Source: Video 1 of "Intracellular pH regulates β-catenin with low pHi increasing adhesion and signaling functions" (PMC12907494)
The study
The authors raise or lower intracellular pH in cultured MDCK (dog kidney epithelial) cells and study the adhesion and signalling protein β-catenin, including its location and stability in single cells.

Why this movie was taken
It is the example of the photoconversion assay. The cell transiently expresses wild-type β-catenin fused to mMaple3, a fluorescent protein that switches from green to red under 405 nm light. Only the converted (red) form is shown, by spinning-disk confocal, in inverted greyscale: darker means more signal. The red rectangle, drawn on every frame, is the cytoplasmic region lit with 405 nm light for 90 s. The legend says the first image is before conversion and the second just after it; the tracking images then follow, every 30 s for 10 min according to the methods. Video frames may repeat images, and there is no printed clock. Scale bar 20 µm. No pH treatment is stated for this cell; it is probably untreated.

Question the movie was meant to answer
After β-catenin is converted in one small region, how do the brightness and distribution of the converted protein in the cell change over time?

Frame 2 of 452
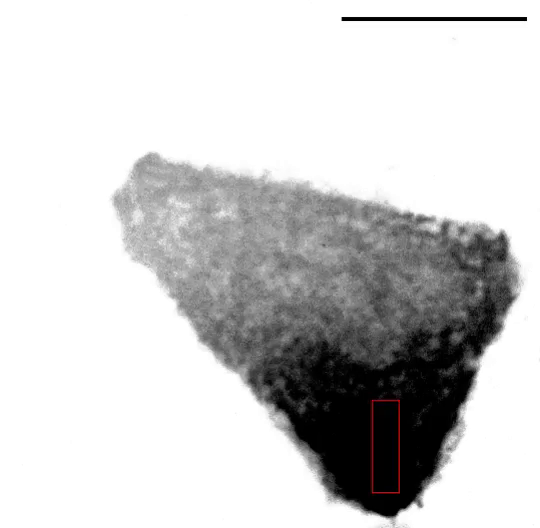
This MDCK epithelial cell carries β-catenin in several exchanging pools: bound to cadherins at cell contacts, soluble in the cytoplasm, and in the nucleus, where it co-activates Wnt target genes. In other work, the destruction complex phosphorylates the soluble pool for ubiquitination and proteasomal degradation, while cadherin binding protects the junctional pool. Converting mMaple3 in one patch marks existing β-catenin, so newly made, unconverted protein stays unseen. The marked protein can then spread, bind, enter the nucleus or be lost, though bleaching also dims it.

The conversion itself happens between the first image and this one. Before it the whole cell is blank, so essentially all the signal now comes from converted β-catenin, including the weak signal at the far end. The protein saturates the tapered end and extends many micrometres beyond the illuminated box, so a mobile cytoplasmic pool probably diffused out during the 90 s exposure, perhaps helped by scattered 405 nm light. The cell is not yet mixed: signal falls steeply toward the far end. A paler, rounded area bordering the converted zone is probably the nucleus, which large proteins enter more slowly through its pores. Small pale spots in the cytoplasm are probably organelles excluding the protein, and the faint margins beside the tip are probably thin lamella. No distinct junctional enrichment is resolved, and neighbouring cells show no signal.

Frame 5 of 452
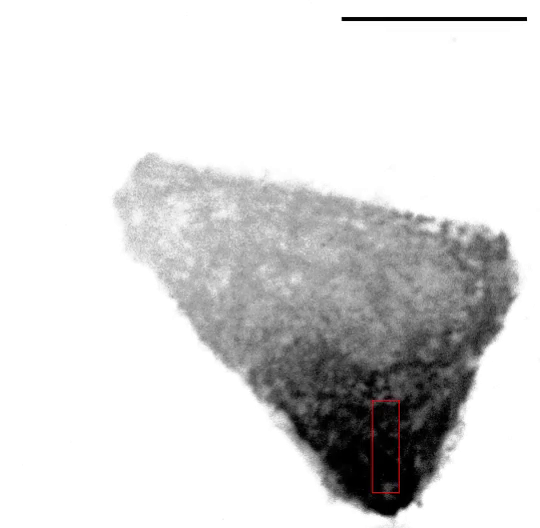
The cell loses converted β-catenin signal throughout, in two abrupt shared steps only seconds apart. Spreading alone cannot explain this: diffusion would brighten the far end while the source dimmed, but here source, nucleus and far end all dim together. Photobleaching, mMaple3 entering a dark state or a change in imaging brightness is probably the cause. Degradation is far too slow: in Xenopus egg extract, for example, β-catenin has a half-life of about an hour (PMC212691).

The converted end still holds far more signal than the opposite end, as expected when so little time has passed, so this persistence says nothing yet about binding. With saturation relieved, small pale inclusions, probably vesicles or other organelles, appear within the source cytoplasm. The presumed nucleus stays at a little over half the signal of the cytoplasm beside it, with a sharper boundary facing the source and no visible nuclear accumulation. The far end's decline gives no support for a growing wave of arrivals there.

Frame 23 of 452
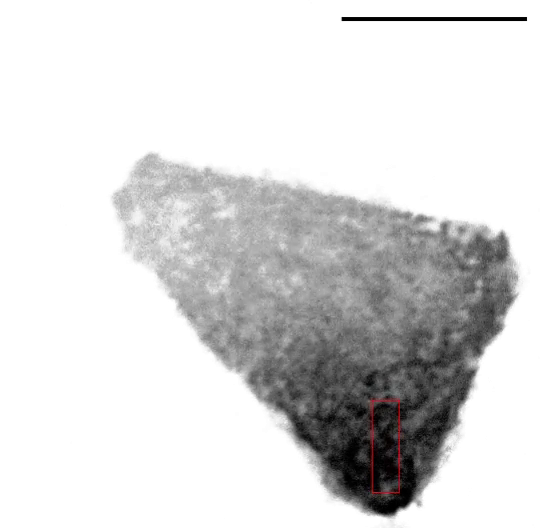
The cell has begun to redistribute its converted β-catenin. After a further brief dimming of every region, the far end and the presumed nucleus gain signal while the source cytoplasm stays level or falls. Over these roughly 25 s the nucleus rises from about 0.55 to 0.64 of the signal in the cytoplasm beside it, and the far end gains proportionally even more. Bleaching and degradation only remove signal and cannot make one region gain on another in this way, so marked protein is moving out of the source, first through cytoplasm and probably also into the nucleus.

The gradient persists, with the tip still far richer than the opposite end. Pale inclusions, probably organelles, now show more clearly in the source and narrow the space through which protein can diffuse. The nuclear boundary loses contrast because the adjoining cytoplasm dims and the nucleus fills slightly, though cytoplasm above or below the nucleus could contribute. A thin, signal-rich line from the nuclear edge to the notch in the cell margin stays in place, perhaps a membrane fold or contact. Selective proteasomal loss at the source is not needed to explain its dimming.

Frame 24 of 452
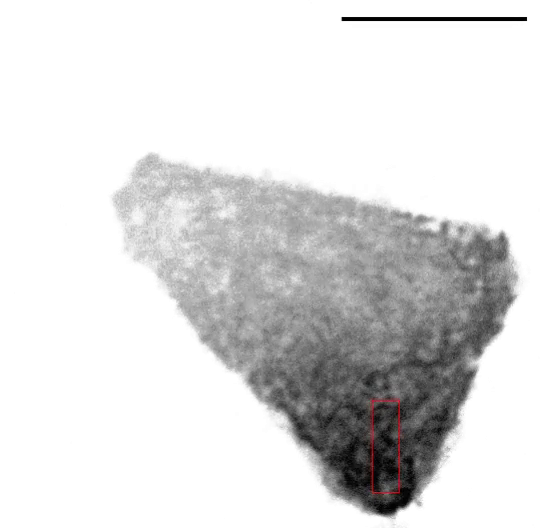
The cell's converted β-catenin keeps its distribution while the whole cell dims abruptly, by roughly 7–10%, from one image to the next. Source, tip and nucleus lose similar fractions and the faint far end slightly more, and the nucleus stays at 0.64 of the signal in the cytoplasm beside it. Diffusion, import and degradation cannot act across an entire cell within a second or two, so this is probably a change in excitation or detection, or a shared change of mMaple3 brightness. A focus change is less likely because the fine texture is unaltered.

The step therefore says nothing against the gains of marked protein already seen at the far end and in the nucleus. The pale inclusions, the cell outline and the thin line to the notch all hold still, as expected of organelles and membranes over so short a time. The steep gradient from tip to far end also survives intact.

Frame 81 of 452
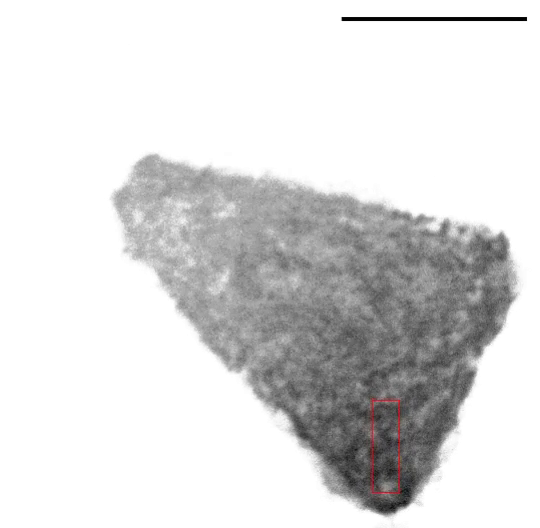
The cell is redistributing its converted β-catenin widely. Over about 75 s signal falls by about a sixth in the cytoplasm in and around the illuminated box, while it rises by about a fifth to a quarter across the presumed nuclear area and by more than half at the faint far end. Bleaching and degradation can only remove signal, so these gains most simply mean net movement of marked protein down its gradient.

The gradual change across many micrometres fits diffusion of a large mobile pool that is slowed. Free tagged β-catenin diffuses at about 15 µm²/s and, in unstimulated HAP1 cells, about 30–40% of cytoplasmic β-catenin sits in very slow complexes (PMC8341982). Free protein alone should level a cell this size within tens of seconds, so binding and crowded organelles probably hold some back here. The nucleus climbs from about 0.6 to 0.85 of the cytoplasm beside it, and its boundary with the source blurs. Import through nuclear pores is therefore more plausible, although cytoplasm above or below the nucleus could contribute.

The tip remains richest, so mixing is incomplete. The cell outline stays fixed, and no sharp line of converted protein builds up at its edges. Some proteasomal loss may accompany the spreading, but source dimming does not require it.

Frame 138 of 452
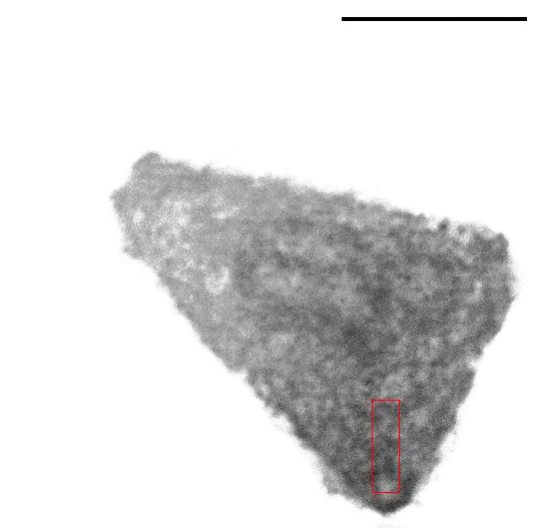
The cell is loading converted β-catenin into its nucleus as the source keeps draining. Signal falls by more than a tenth in and around the illuminated box, while the presumed nuclear area gains slightly and comes level with the cytoplasm beside it, up from 0.85 at the start of the interval. The far cytoplasm has meanwhile stopped gaining, so spreading through cytoplasm is no longer raising signal there while the nucleus still fills. A border now appears on the nucleus's far side. Together these strengthen the case for entry through a slower barrier, the nuclear envelope, although cell thickness could contribute to the border.

In other work, β-catenin enters without importin α/β1, and transportin can carry it (PMC9665845); TCF/LEF binding helps retain it. Paler patches within the area may be nucleoli or overlying organelles.

The tip remains richest, but its lead has shrunk. The thin line to the notch loses contrast, so it gives no sign of collecting marked protein, and the cell edges show no junctional build-up. Source loss alongside nuclear gain favours redistribution, without excluding some degradation.

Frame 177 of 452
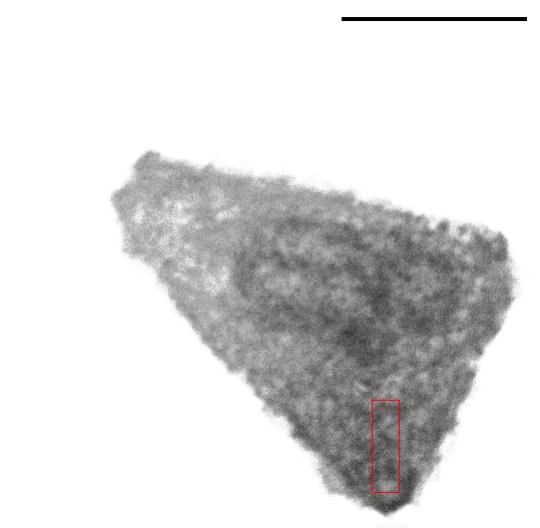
The nucleus becomes richer in converted β-catenin than the cytoplasm beside it and is still filling. As the cytoplasm between it and the illuminated box gradually pales, the nuclear area deepens slightly, passing from level with its flanking cytoplasm to about 1.1 times it, and it now stands out even on its source-facing side, where it began paler. Uniform bleaching would not reverse that contrast, and simple diffusion would tend only to level concentrations. Binding to nuclear partners such as TCF/LEF could hold the protein there, although the organelle-crowded cytoplasm may also simply offer it less free volume.

The densest patch, at the nucleus's source-facing edge, deepens with the nucleus. It fills the small bulge that was pale when the nucleus was pale, and its outer border has stayed put while the cytoplasm just outside drained. It is therefore probably a lobe of the nucleus rather than a cytoplasmic structure, though this single channel cannot prove it. Paler patches within the nuclear area persist, compatible with nucleoli.

The extreme tip still keeps a strong signal, so a slowly exchanging fraction or a thicker region probably remains there. The far cytoplasm shows no clear gain, and the continuing source loss could combine import into the nucleus, bleaching and some degradation.

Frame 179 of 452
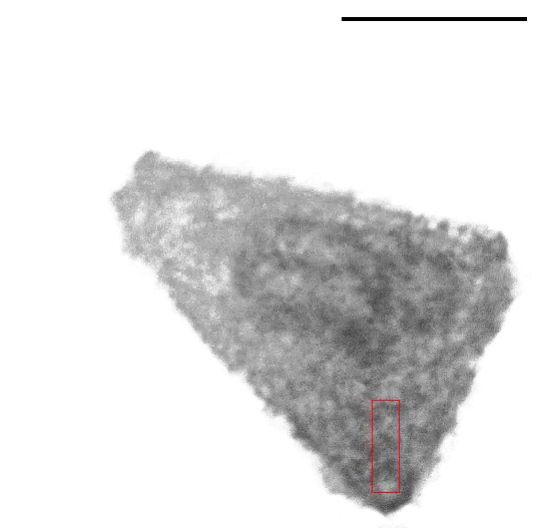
The cell's converted β-catenin does not redistribute over this short step; the whole cell simply dims at once, by roughly 9–10%. The tip, source, nucleus and dense patch lose similar fractions and the faint far end slightly more. The nucleus keeps its slight lead over the flanking cytoplasm. A loss this abrupt and this widely shared, with unchanged fine texture, fits a brief change in excitation or detection better than nuclear export, degradation or a focus shift. Bleaching in one exposure is possible but would be unusually strong.

The dense patch at the source-facing side of the nucleus keeps the same contrast with the rest of the nucleus, so it neither gains nor releases protein. The nuclear area remains richer than the cytoplasm around it, which is compatible with retention, though unequal accessible volume or cell thickness could also sustain that contrast. The cell outline and the small pale inclusions beyond the box hold still, so no organelle movement can be read from this step. The tip stays richer than the far cytoplasm, so mixing remains incomplete.

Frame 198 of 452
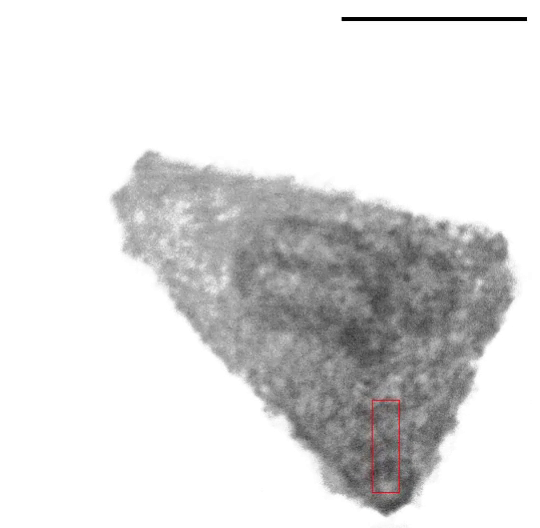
The cell has entered a slower phase of redistribution: converted β-catenin keeps almost the same regional pattern, with the tip and nucleus richer than the far cytoplasm. The whole cell brightens by about 6%, source, nucleus and far end together, recovering part of the last dip. That recovery shows the dip was not permanent bleaching or degradation, and it explains why the nuclear area deepens.

Beneath this shared change the nucleus gains only slightly on its surroundings, most visibly against the cytoplasm facing the box, which it now just exceeds. Such a small continuing gain fits slow import toward a balance with export, with retention or unequal accessible volume setting the final contrast. The dense patch stays in place at the same contrast with the rest of the nucleus.

The larger pale patches inside the nuclear area hold their positions while small inclusions in the cytoplasm change more. That contrast modestly favours nucleoli or dense chromatin for the former, and moving organelles for the latter. Cell edges still show no junctional build-up.

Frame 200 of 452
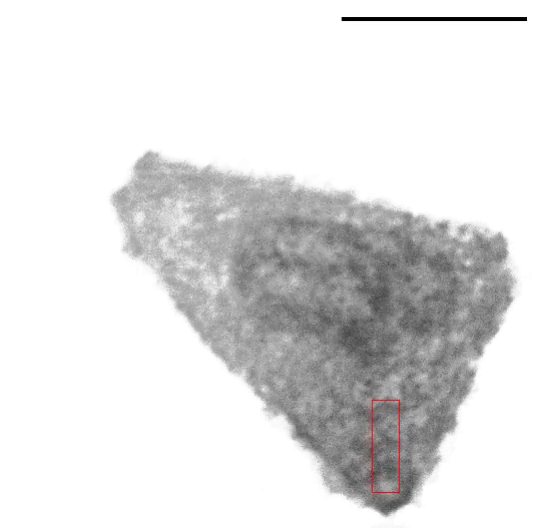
The cell shows no net redistribution of converted β-catenin over this short step. The whole cell dims at once by about 5–7%, tip and source as much as nucleus and the faint far end slightly more, so the regional pattern is unchanged: tip and nucleus richer than the far cytoplasm, and the dense patch at the nucleus's source-facing side as prominent as before. A similar shared dip has already recovered once, so this one is probably another change in excitation or detection, and it reports neither export, bleaching nor proteasomal loss.

The fine texture is no more altered than between any two neighbouring images, so organelle movement cannot be read from it. The persisting regional differences remain compatible with slow exchange or binding, but unequal accessible volume or cell thickness could maintain them too.

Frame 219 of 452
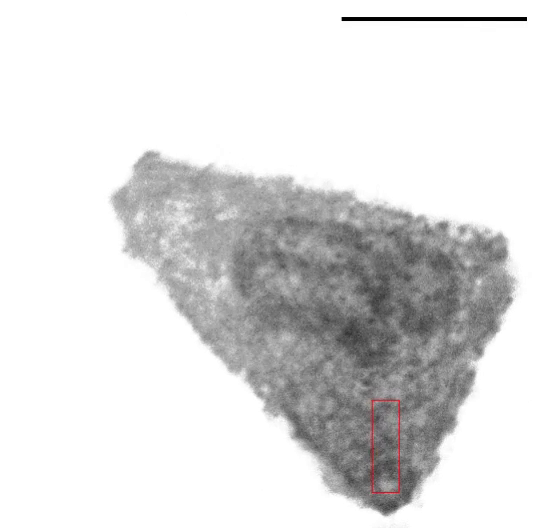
The nucleus continues to gain converted β-catenin on the surrounding cytoplasm, slowly. Most of its visible deepening is shared: the whole cell brightens by about 8% as it recovers from the last dip. Beyond that, the nucleus rises from about 1.11 to 1.14 times the flanking cytoplasm over about 25 s. Its border is now clearer around more of its edge, including the side facing the cell's broad edge, where it had blended into similarly rich cytoplasm. Shared brightness changes and uniform bleaching would leave that ratio alone, so slow import with retention fits best, though faster loss from cytoplasm could look similar.

The dense patch at the source-facing edge strengthens only in step with the rest of the nucleus, as a thicker or richer nuclear lobe would. Paler patches inside the nucleus persist, still compatible with nucleoli. The tip remains rich and the far cytoplasm shows no gain beyond the shared brightening, so overall mixing stays slow.

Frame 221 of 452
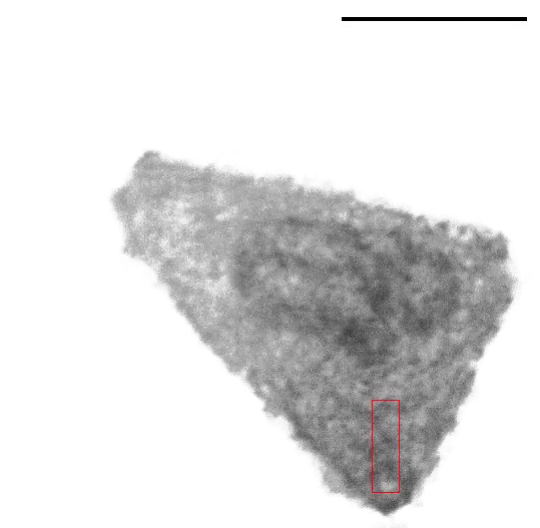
The cell shows no net movement of converted β-catenin in this short step. The whole cell dims together by about 6%, tip, source, nucleus and cytoplasm alike and the faint far end slightly more, and the nucleus keeps its lead of about 1.15 times the flanking cytoplasm. The same shared dip has now come and recovered several times, so it is probably a change in excitation or detection rather than export, bleaching or proteasomal loss. Because the nuclear lead survives it, the slow gain of nucleus over cytoplasm is not part of this fluctuation, and the case for continuing import or retention stands.

The dense patch at the source-facing nuclear edge fades only in proportion and stays in place, as expected of a nuclear lobe or other persistent structure. The fine pale inclusions between the nucleus and the box show no unusual change within a fixed outline. The tip stays richer than the far cytoplasm.

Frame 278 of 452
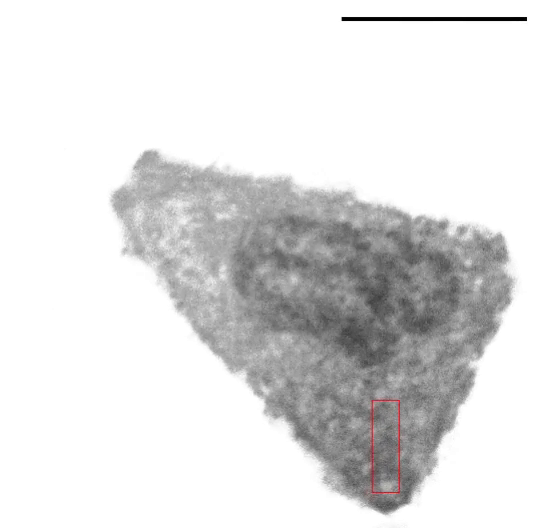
The cell continues to shift converted β-catenin from cytoplasm to nucleus, slowly. Over about 75 s the cytoplasm between the box and the nucleus holds or pales slightly while the nuclear area deepens by a few per cent, so the nucleus rises from about 1.15 to 1.2 times the flanking cytoplasm and its border shows around most of its edge. This contrast builds over the whole interval and survives the brief whole-cell dips, so it supports ongoing net import or retention. Bleaching or degradation confined to the cytoplasm could also widen the contrast, since the nuclear gain itself is small.

The sharper border outlines two adjoining lobes, together about 25 µm across. That is large for one MDCK nucleus, so this is probably a lobed nucleus or two touching nuclei. The dense patch, several micrometres wide, bulges from them toward the box. It is too large to be a centrosome alone, and it has filled along with the nucleus inside a border that was already there when the bulge was pale, so it is probably a third, smaller lobe.

The tip stays rich and the far cytoplasm pale, with no junctional build-up, so equilibration remains incomplete.

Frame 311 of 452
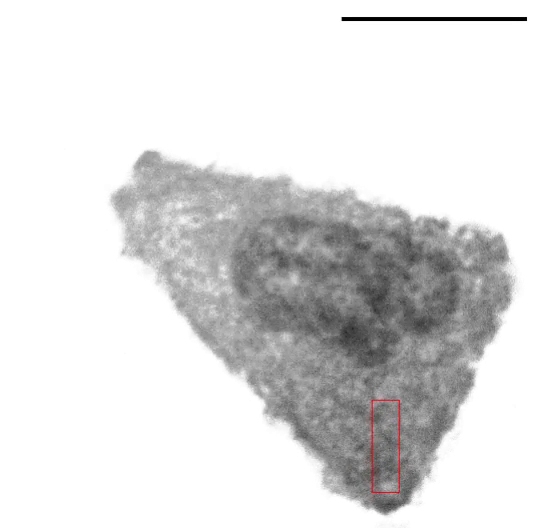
The cell is in a slow, near-steady phase: converted β-catenin stays richer in the nucleus than in the cytoplasm around it, and little more leaves the source. The whole cell waxes and wanes by several per cent and ends brighter, which deepens nucleus, source and far end together. Beneath that, the nucleus gains only about 1–2% more on the neighbouring cytoplasm over about 45 s, so any net import is small. Continued retention fits, although unequal accessible volume or thickness could also sustain the contrast.

The dense patch at the source-facing nuclear edge looks darker and crisper only because the cell is brighter; its contrast with the rest of the nucleus is unchanged, so no local binding need be invoked. The larger pale patches in the nuclear area keep their places while fine cytoplasmic inclusions rearrange, which again favours nucleoli or dense chromatin over drifting vesicles.

The tip stays richer than the far cytoplasm, so mixing is incomplete. Without broad signal loss, degradation over this interval is too slow to detect.

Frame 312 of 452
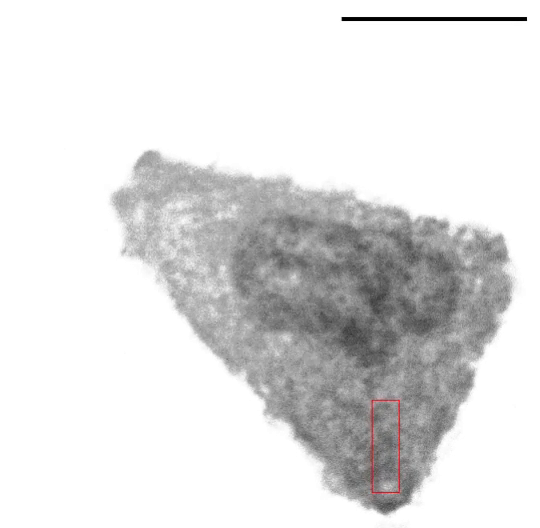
The cell does not redistribute converted β-catenin over this short step: the whole cell dims at once by about 6–7%, tip and source as much as nucleus and the faint far end slightly more. The nucleus and tip stay richer than the far cytoplasm, the two-lobed nuclear outline holds, and the nuclear lead over the flanking cytoplasm is unchanged. Similar shared dips have recovered before, so this is not evidence of nuclear export, bleaching or proteasomal loss.

The dense patch at the source-facing nuclear edge fades only in step with the rest of the nucleus, which suits a stable nuclear lobe. The larger pale patches inside the nuclear area also persist, compatible with nucleoli. Fine cytoplasmic texture changes no more than between any neighbouring images, so it gives no sign of organelle movement here.

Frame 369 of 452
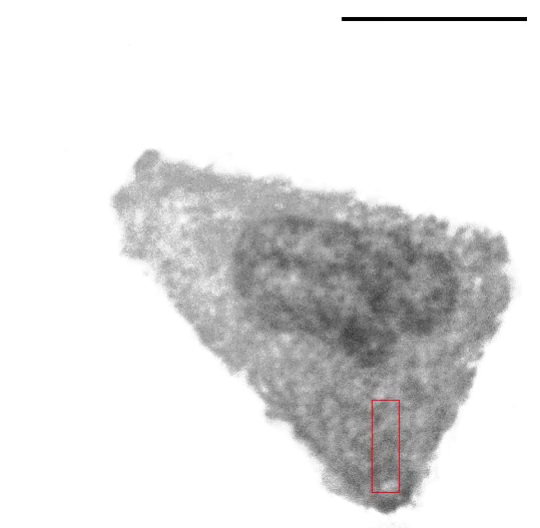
The cell stays in its slow phase, with the cytoplasm losing a little more converted β-catenin signal than the nucleus. The illuminated box, the cytoplasm between it and the nucleus and the far cytoplasm all pale over about 75 s, the box by about 7% and the far end by somewhat more, while the nucleus roughly holds its signal. Because the far end pales too, this is not simply protein draining from the source into the rest of the cytoplasm. Uniform bleaching would dim nucleus and cytoplasm in proportion, so the nuclear pool is probably retained or topped up by slow import. Faster loss of cytoplasmic protein, including some degradation, could look similar, and the change is small.

The dense patch at the source-facing nuclear edge now has a rounded, sharper border against the paler cytoplasm and resolves into a darker core with an adjoining lower part. Its steady outline again suits a small nuclear lobe or bleb better than a perinuclear structure, though without a DNA marker this remains unproven.

The larger pale nuclear patches broadly persist, and the tip stays richer than the far cytoplasm, so mixing remains incomplete. The cell edges still show no junctional build-up.

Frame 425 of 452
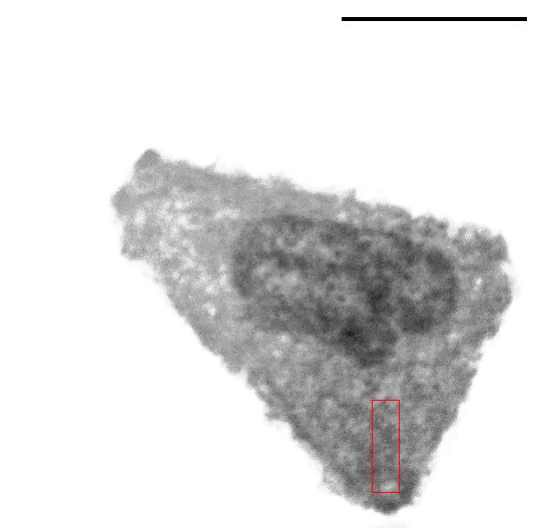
The nucleus still holds the cell's main pool of converted β-catenin away from the tip and keeps a small, slowly rising lead over the cytoplasm. The whole cell first stays slightly dim and then brightens late by about 10%, in the source and far end as well as the nucleus, so the late nuclear deepening is mostly shared and is not a burst of import. Against that shared change the nucleus rises only from about 1.27 to 1.3 times the flanking cytoplasm over about 75 s. Import and export are therefore probably close to balance, with retention or unequal accessible volume maintaining the difference.

The dense patch keeps its rounded outline, with a paler cleft between it and the neighbouring lobe. Its persistence and its constant contrast with the rest of the nucleus favour a nuclear lobe or bleb, though a perinuclear structure remains possible. The larger pale nuclear patches also persist, compatible with nucleoli. The far cytoplasm stays palest and the tip remains rich, so the cell still has not mixed evenly, and no broad loss points to rapid degradation.

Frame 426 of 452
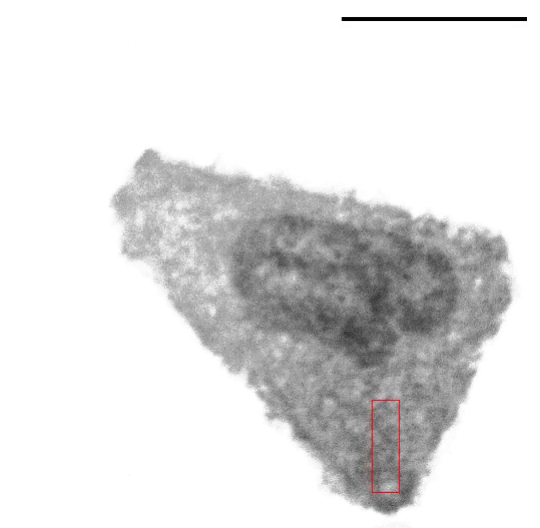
The cell shows no net redistribution of converted β-catenin over this short step: the whole cell dims at once by about 7%, the tip and source as much as the nucleus and the faint far end slightly more. The nucleus and tip remain its richest regions, the far cytoplasm its palest, and the nuclear lead over the cytoplasm is unchanged. A shared dip like this has reversed several times, so neither export, bleaching nor proteasomal loss can be read from it.

The dense patch at the source-facing nuclear edge fades in step with the rest of the nucleus and keeps its place and the paler cleft beside it. A stable structure, probably a nuclear lobe, explains that better than a transient accumulation of protein. The larger pale nuclear patches also persist, and the fine texture is no more altered than between any neighbouring images.

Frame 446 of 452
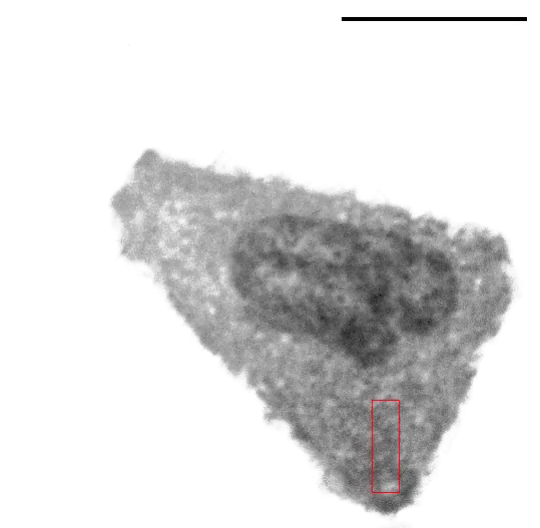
The cell stays near its steady pattern, with converted β-catenin richest in the nucleus and at the tip and palest in the far cytoplasm. The nuclear signal deepens again and the border looks crisper around both lobes, but the source, tip and far end brighten as well, by about 8% for the whole cell, restoring what the last step lost. The nucleus gains nothing on the neighbouring cytoplasm over these roughly 25 s, so no net import shows. Inward and outward traffic are probably balanced, or exchange is slow.

The dense patch, its cleft and the pale nuclear areas deepen in proportion without moving, as stable nuclear structures would. With the nuclear pool persisting and no lasting broad loss, retention or slow exchange probably dominates over rapid degradation. The earlier, larger shift from source to nuclear area remains the main evidence for redistribution.

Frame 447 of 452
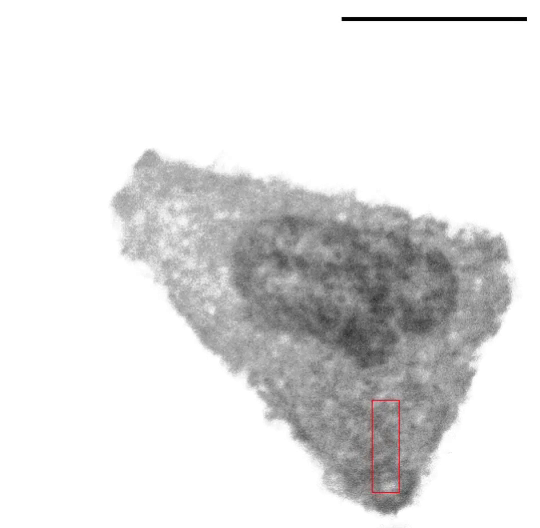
The cell shows no net movement of converted β-catenin over this short step. The whole cell dims at once by about 8–9%, tip, source, nucleus and dense patch alike and the faint far end slightly more, and the nuclear lead over the cytoplasm is unchanged, so there is no sign of export or junctional capture. This shared dip has come and recovered before, probably through changes in excitation or detection, so it does not report bleaching or proteasomal loss.

The dense patch, its cleft and the larger pale nuclear areas keep their places, as stable nuclear structures would. The pale cytoplasmic inclusions also stay put, so no organelle movement is evident here. The tip and nucleus still hold more converted protein than the far cytoplasm, consistent with slow exchange, retention or unequal accessible volume, and not with rapid degradation.

